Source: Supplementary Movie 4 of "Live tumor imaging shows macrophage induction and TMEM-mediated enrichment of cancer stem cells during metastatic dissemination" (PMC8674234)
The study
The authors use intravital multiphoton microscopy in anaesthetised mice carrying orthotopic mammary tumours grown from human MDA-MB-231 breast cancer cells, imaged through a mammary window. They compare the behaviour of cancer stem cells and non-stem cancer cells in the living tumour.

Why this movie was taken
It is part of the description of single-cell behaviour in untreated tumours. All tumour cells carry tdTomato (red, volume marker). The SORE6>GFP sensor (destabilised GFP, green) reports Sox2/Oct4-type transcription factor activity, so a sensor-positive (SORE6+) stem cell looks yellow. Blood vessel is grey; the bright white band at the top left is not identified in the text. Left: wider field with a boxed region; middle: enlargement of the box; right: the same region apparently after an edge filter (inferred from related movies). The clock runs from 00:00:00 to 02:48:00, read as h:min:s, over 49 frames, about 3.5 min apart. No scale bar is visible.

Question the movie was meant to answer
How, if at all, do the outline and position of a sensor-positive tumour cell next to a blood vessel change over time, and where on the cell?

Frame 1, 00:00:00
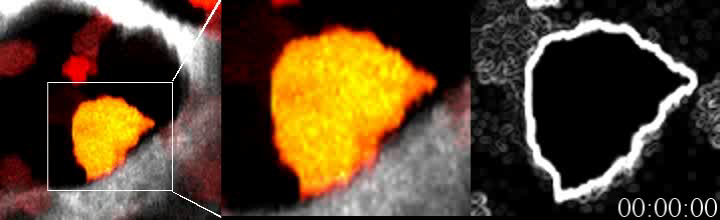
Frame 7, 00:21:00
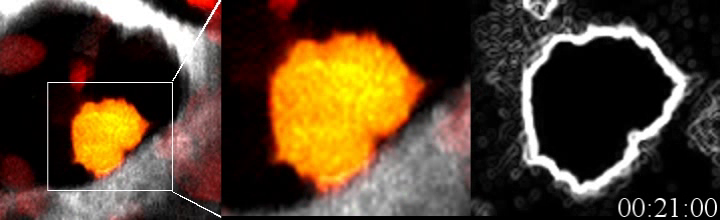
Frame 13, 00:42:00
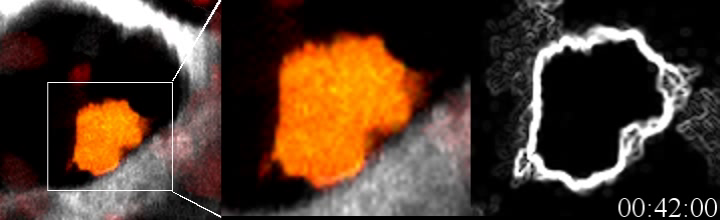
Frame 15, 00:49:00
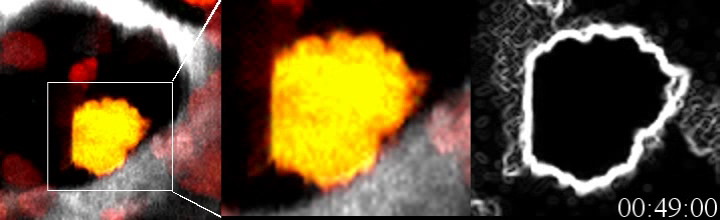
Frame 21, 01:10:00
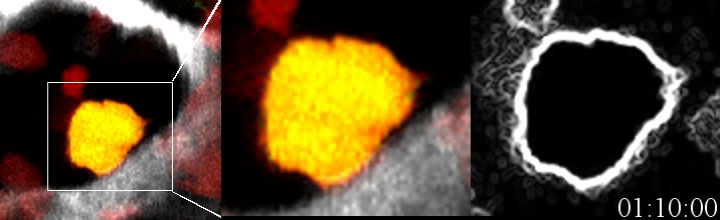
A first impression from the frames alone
An indentation stays at one address for almost the whole movie, as if something unlabelled sits there. Seen: the shallow notch at the start, the dim patch inside the flank around 00:59:30 and 01:13:30 to 01:31, and the open notch from 01:34:30 lie at nearly the same position, although the rest of the outline is remodelled. By 02:16:30 to 02:37:30 the notch has a straight, sharp inner wall and divides the cell into two lobes. Inference: a purely contractile dent would be expected to wander or relax, so a fixed external object is plausible: a collagen fibre, a pericyte or a perivascular macrophage indenting the cell. Known: macrophages sit beside tumour vessels and promote tumour cell protrusion and entry into vessels in other mammary tumours. A lasting cortical fold is the internal alternative.

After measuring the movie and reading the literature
A tumour cell's lasting dent beside a vessel
One tumour cell beside a blood vessel keeps a dent about two micrometres deep on its vessel-facing side for almost three hours; it is deeper than the lasting dents on two comparison cells, but it slowly moves back with the cell, and the movie cannot show whether anything presses on it.

What cannot be tested comes first. This movie has no collagen, macrophage or membrane channel, and its vessel is a time average. Whether something sits in the dent is therefore untested, and all that follows concerns one cell.

The dent is real. With the outline set at half of each frame's own green brightness, the vessel-facing side is concave in 49 of 49 frames. Its place along the vessel shifts by about 1.5 micrometres between parts of the movie, and it stays about 2 micrometres deep (scale estimated from Fig 2d).

Two findings complicate the first reader's picture. In the first hour and a half the dent still holds red cell signal, reaching 12.5-14.5 pixels past the green edge against 4-6.5 at the lobes; it opens in both colours only near 01:34:30. Red is clipped, so thin cytoplasm would look solid. And the dent is not anchored: its floor retreats about 10 pixels from the averaged vessel along with the cell's flank. This is a slow trend; frame to frame, notch and flank do not move together.

The first reader argued that a cell-made dent would wander or relax. Long life alone does not show an object: a moderate concavity persists in 94% of frames on the same cell's top side, in 96% for a stem cell away from vessels and in 94% for a non-stem cell. But depth speaks the other way. This notch is the sharpest of those measured, about 1.7 times the next, and 8% of cell diameter deep against 3.5-5%. The red filling is also mostly absent at the top concavity. With only two comparison cells, I cannot call the depth unusual or ordinary.

In 3D the same cell is lobed and furrowed on several faces at 01:34:30, though from 5-micrometre steps. In Movie 3, where collagen is visible, a stem cell has a concave flank with the visible fibre lying elsewhere.

The paper describes only protrusions; Fig 2d shows the dent unmarked, and Fig S4 scores protrusions. The nearest paper opened, PMC4227649, places slow protruding cells beside fibres, macrophages and vessels, without a lasting dent in the passages read.

I favour a lasting cleft between two lobes of this cell, about 60%, with an attached outside object at about 20% and optics alone at about 15%. Seen: a deep, lasting, slowly retreating notch in one cell. Inferred: its cause.

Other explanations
1. External unlabelled object (fibre, pericyte, macrophage): about 22%. For: perivascular site; along-vessel address stable to about 1.5 um; the deepest notch measured among the cells compared; 60-70% of stem cells touch a macrophage in this model. Against: notch floor moves back with the cell, so the object would have to travel with it; red signal in the notch for the first 1.5 h; no distinct shadow at gain 4. No channel that could show it.
2. Mainly optical or display (slow z-drift through a lobed cell, clipped red, dimming, static vessel overlay): about 15% as sole cause, and a contributor. For: prominence rises with time (rho 0.42) and with lower signal (rho -0.41). Against: 49/49 frames at brightness-normalised threshold.
3. A red-only tumour-cell process lying in the notch: about 3%; not separable from thin cytoplasm because red is clipped.

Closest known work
Nearest, PMC4227649 (opened): intravital MDA-MB-231 tumours; slow cells make small protrusions often adjacent to collagen fibres, macrophages and vessels. Same setting; treats protrusions, and the passages read do not describe a lasting dent. What is left as new is only the description of one deep, long-lived vessel-side notch.
PMC8331046 (opened): 3D live reconstruction of MB-231 cells on endothelial networks; the passages returned do not describe a lasting notch.
PMC5946803, PMC5129016 (not opened, abstracts): perivascular macrophages assist intravasation; macrophage contact induces invadopodia. Makes a macrophage plausible, shows no indentation.
PMC6015082, PMC6160491 (not opened, abstracts): matrix constrains and deforms invading cells and nuclei; a known kind of external deformation.
No paper found on this specific notch; the searches matched titles and abstracts only.

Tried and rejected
Late dimming as sole cause: rejected, depth is present at 30, 50 and 70% relative thresholds.
My first claim that such dents are simply ordinary: narrowed. Persistence is shared by both comparison cells, but at a strict cut (curvature x radius < -2) this notch is in 100% of frames, against 76% (own top), 65% (Movie 6) and 25% (Movie 8).
Notch fixed in tissue: not supported over the whole movie, but frame-to-frame data do not decide.
Neighbouring red cells as drift markers: unusable, they fade and change shape.
Position relative to centroid or image: SD 5.3/6.0 against 5.0/4.2 px, not decisive.
Object shadow at gain 4: gap dark along the whole flank.
Hull-defect positions: agree broadly but jump when defects merge.
Macrophage or SHG signal at the notch: cannot be tested, no such channel.

